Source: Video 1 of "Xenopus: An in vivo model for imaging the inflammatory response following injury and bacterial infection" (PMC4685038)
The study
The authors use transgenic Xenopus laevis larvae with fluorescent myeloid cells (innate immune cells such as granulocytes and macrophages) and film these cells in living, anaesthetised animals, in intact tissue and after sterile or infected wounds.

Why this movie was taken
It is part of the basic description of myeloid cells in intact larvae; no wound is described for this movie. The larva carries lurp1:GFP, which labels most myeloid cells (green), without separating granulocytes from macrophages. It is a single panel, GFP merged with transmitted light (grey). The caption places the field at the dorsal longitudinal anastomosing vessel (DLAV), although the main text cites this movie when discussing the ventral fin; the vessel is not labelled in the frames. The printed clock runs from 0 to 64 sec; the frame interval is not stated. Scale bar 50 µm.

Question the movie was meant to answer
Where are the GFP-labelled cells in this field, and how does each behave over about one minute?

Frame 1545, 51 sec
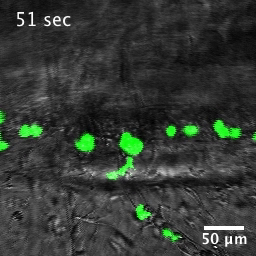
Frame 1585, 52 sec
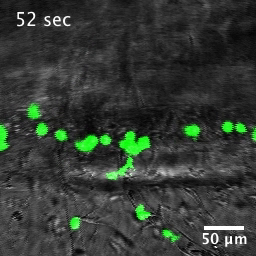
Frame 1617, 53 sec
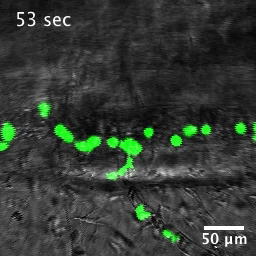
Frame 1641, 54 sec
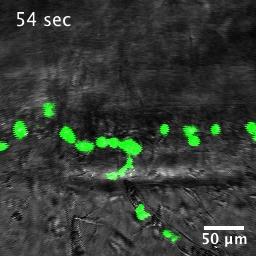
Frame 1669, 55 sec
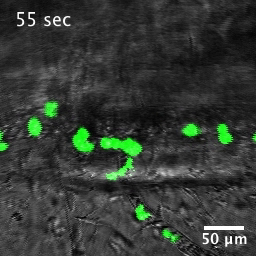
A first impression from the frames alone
One dim cell decelerates gradually and arrests de novo near the vessel crossing. Seen: a dim, mottled cell on the trunk side of the main traffic advances in ever smaller steps from about 51 sec and has stopped by about 59 sec. It then holds position for some 5 sec while other cells keep moving finward of it. Its stopping place lies close to where the crossing cell was seen at the trunk edge at 46 sec. Most other holds in the lane begin with an abrupt brake and end in release. Inference: this may be the full course from slow rolling to firm arrest, at a vessel crossing. A side branch with stagnant flow, or movement in another vessel layer, would look similar.

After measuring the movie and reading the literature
Rolling blood cell stops at a vessel branch
In an unwounded frog tadpole, one white blood cell moving along the edge of a vessel slowed in a stop-and-go way over about seven seconds and stopped where a side vessel meets it, but the film ends 5.8 seconds later, too soon to tell a lasting arrest from a temporary hold.

The question was whether one white blood cell in an intact tadpole was filmed going from slow rolling to firm arrest at a vessel crossing. The deciding tests cannot be run here: there is no depth series, vessel-wall label, adhesion block or later footage. What follows rests on one cell.

The slowing and stop are real. The cell enters at the left near 51 s, follows the trunk-side edge of the vessel, and after drift correction falls from about 42 um/s to near zero by 58.2 s. It then stays within about a micrometre for the last 5.8 s; its scatter is somewhat larger than that of static controls measured slightly differently. The approach is not smooth: it halts for a second, jumps 6 um, creeps and stops.

The place is a vessel junction. Flicker in the transmitted light outlines two trunk-side vessels meeting the lane where the cell stops, with a fin vessel opposite. Flicker around the stopped cell stays well above static tissue, though about 10% lower on two sides than before. All four crossing events run from trunk to fin without being carried along the lane, so the crossing vessel may lie at another depth.

The claim of distinctiveness is weakened. At least two other cells slowed gradually, one lodging near the smaller oval and one moving on, although neighbours touch and identities could have been exchanged. A neighbour on the other side of the lane held still, securely for 6.3 s and probably for about 17 s, then left after another cell reached it. A 5.8-s hold cut off by the end of the film cannot be called firm arrest. I found no second cell on this edge, so nothing shows whether the junction favours stopping; low speeds also occur elsewhere.

The best account is a temporary or lasting hold of a wall-rolling cell, cause untested: adhesion, slow flow or the shape of the mouth. Video 2 shows a cell at a branch mouth in many frames after UV exposure, but its sampling cannot show slowing. Videos 11 and 12 do not test it.

The source paper, the only paper opened, already says cells here roll along the endothelium; the parts examined do not describe this stop. Rolling followed by arrest is textbook biology. What is left as new is one truncated time course, of low interest without longer filming of labelled vessels.

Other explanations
1. Temporary hold, later released: 45% (counted above). FOR: one neighbour hold ended in release (1 examined), and this cell's own halt and jump. AGAINST: nothing measured; the movie ends.
2. Slow flow, or a step in the wall at the mouth, stops the cell without special adhesion: 20%. FOR: normalised flicker 0.25 here v 0.36 mid-lane; lane edge steps inward from y about 103 to 106-107; median tracked speed 14 um/s at x=30-60, 7 at 60-75, 5 at 75-90. AGAINST: flicker was the same (0.255) at x=40, where the cell was moving, and lower still downstream (0.20, 0.16); equally low speeds occur away from this mouth (2.4 um/s at x=15-30 and 120-135), and the speed bins include held or lodged cells.
3. Crossing vessel or another layer, overlapping in projection: 12%. FOR: 4 of 4 crossing cells shift slightly upstream rather than being carried down the lane, so that vessel may lie at another depth. AGAINST: this cell came 60 px along the lane, not down a branch.
4. General fall in flow: under 2%; flicker 16.4 to 16.3 and 20.3 to 20.5 in the lane, other cells keep moving.
5. Drift, focus or splice artefact: under 2%.

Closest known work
Nearest paper opened: PMC4685038 (source; opened in part). Same movie, same rolling; what remains new is only the time course of one cell slowing and stopping at a branch mouth. No other paper was opened, which limits any novelty statement.
Search abstracts only, NOT opened: PMC8417109 (integrin states mediate slow rolling, then firm arrest; mouse). PMC5098908 (slow rolling and adhesion, inflamed mouse cremaster). PMC6008471 (adhesion strongest near the capillary to venule transition, shaped by flow; in vitro). PMC8222393 (flow profiles permissive for arrest of circulating tumour cells). PMC3656870 (tether-based monocyte arrest). They are leads, not tests. Ten searches listed no Xenopus rolling-to-stop time course. Established knowledge: rolling, slow rolling and arrest are textbook steps.

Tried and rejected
Corrected on re-checking: my first version used an early dim cell (frames 1 to about 490) as a counterexample that passed the same mouth on the trunk edge. Its linked track lies at y about 126-129, while this cell stops at y=110 and the lane spans about 103-136, so it was not on that edge; the counterexample is withdrawn. A check failed (function argument). The threshold tracker in a check lost the cell at frame 1853 beside a neighbour; a gated centroid replaced it. Comparison trackers in a check jumped between cells ('earlydim', 'lower', 'creep' unusable). Grey flicker is not a velocity; blood speed was not measured. The 40-call limit was reached, so no further test could be run on re-checking.

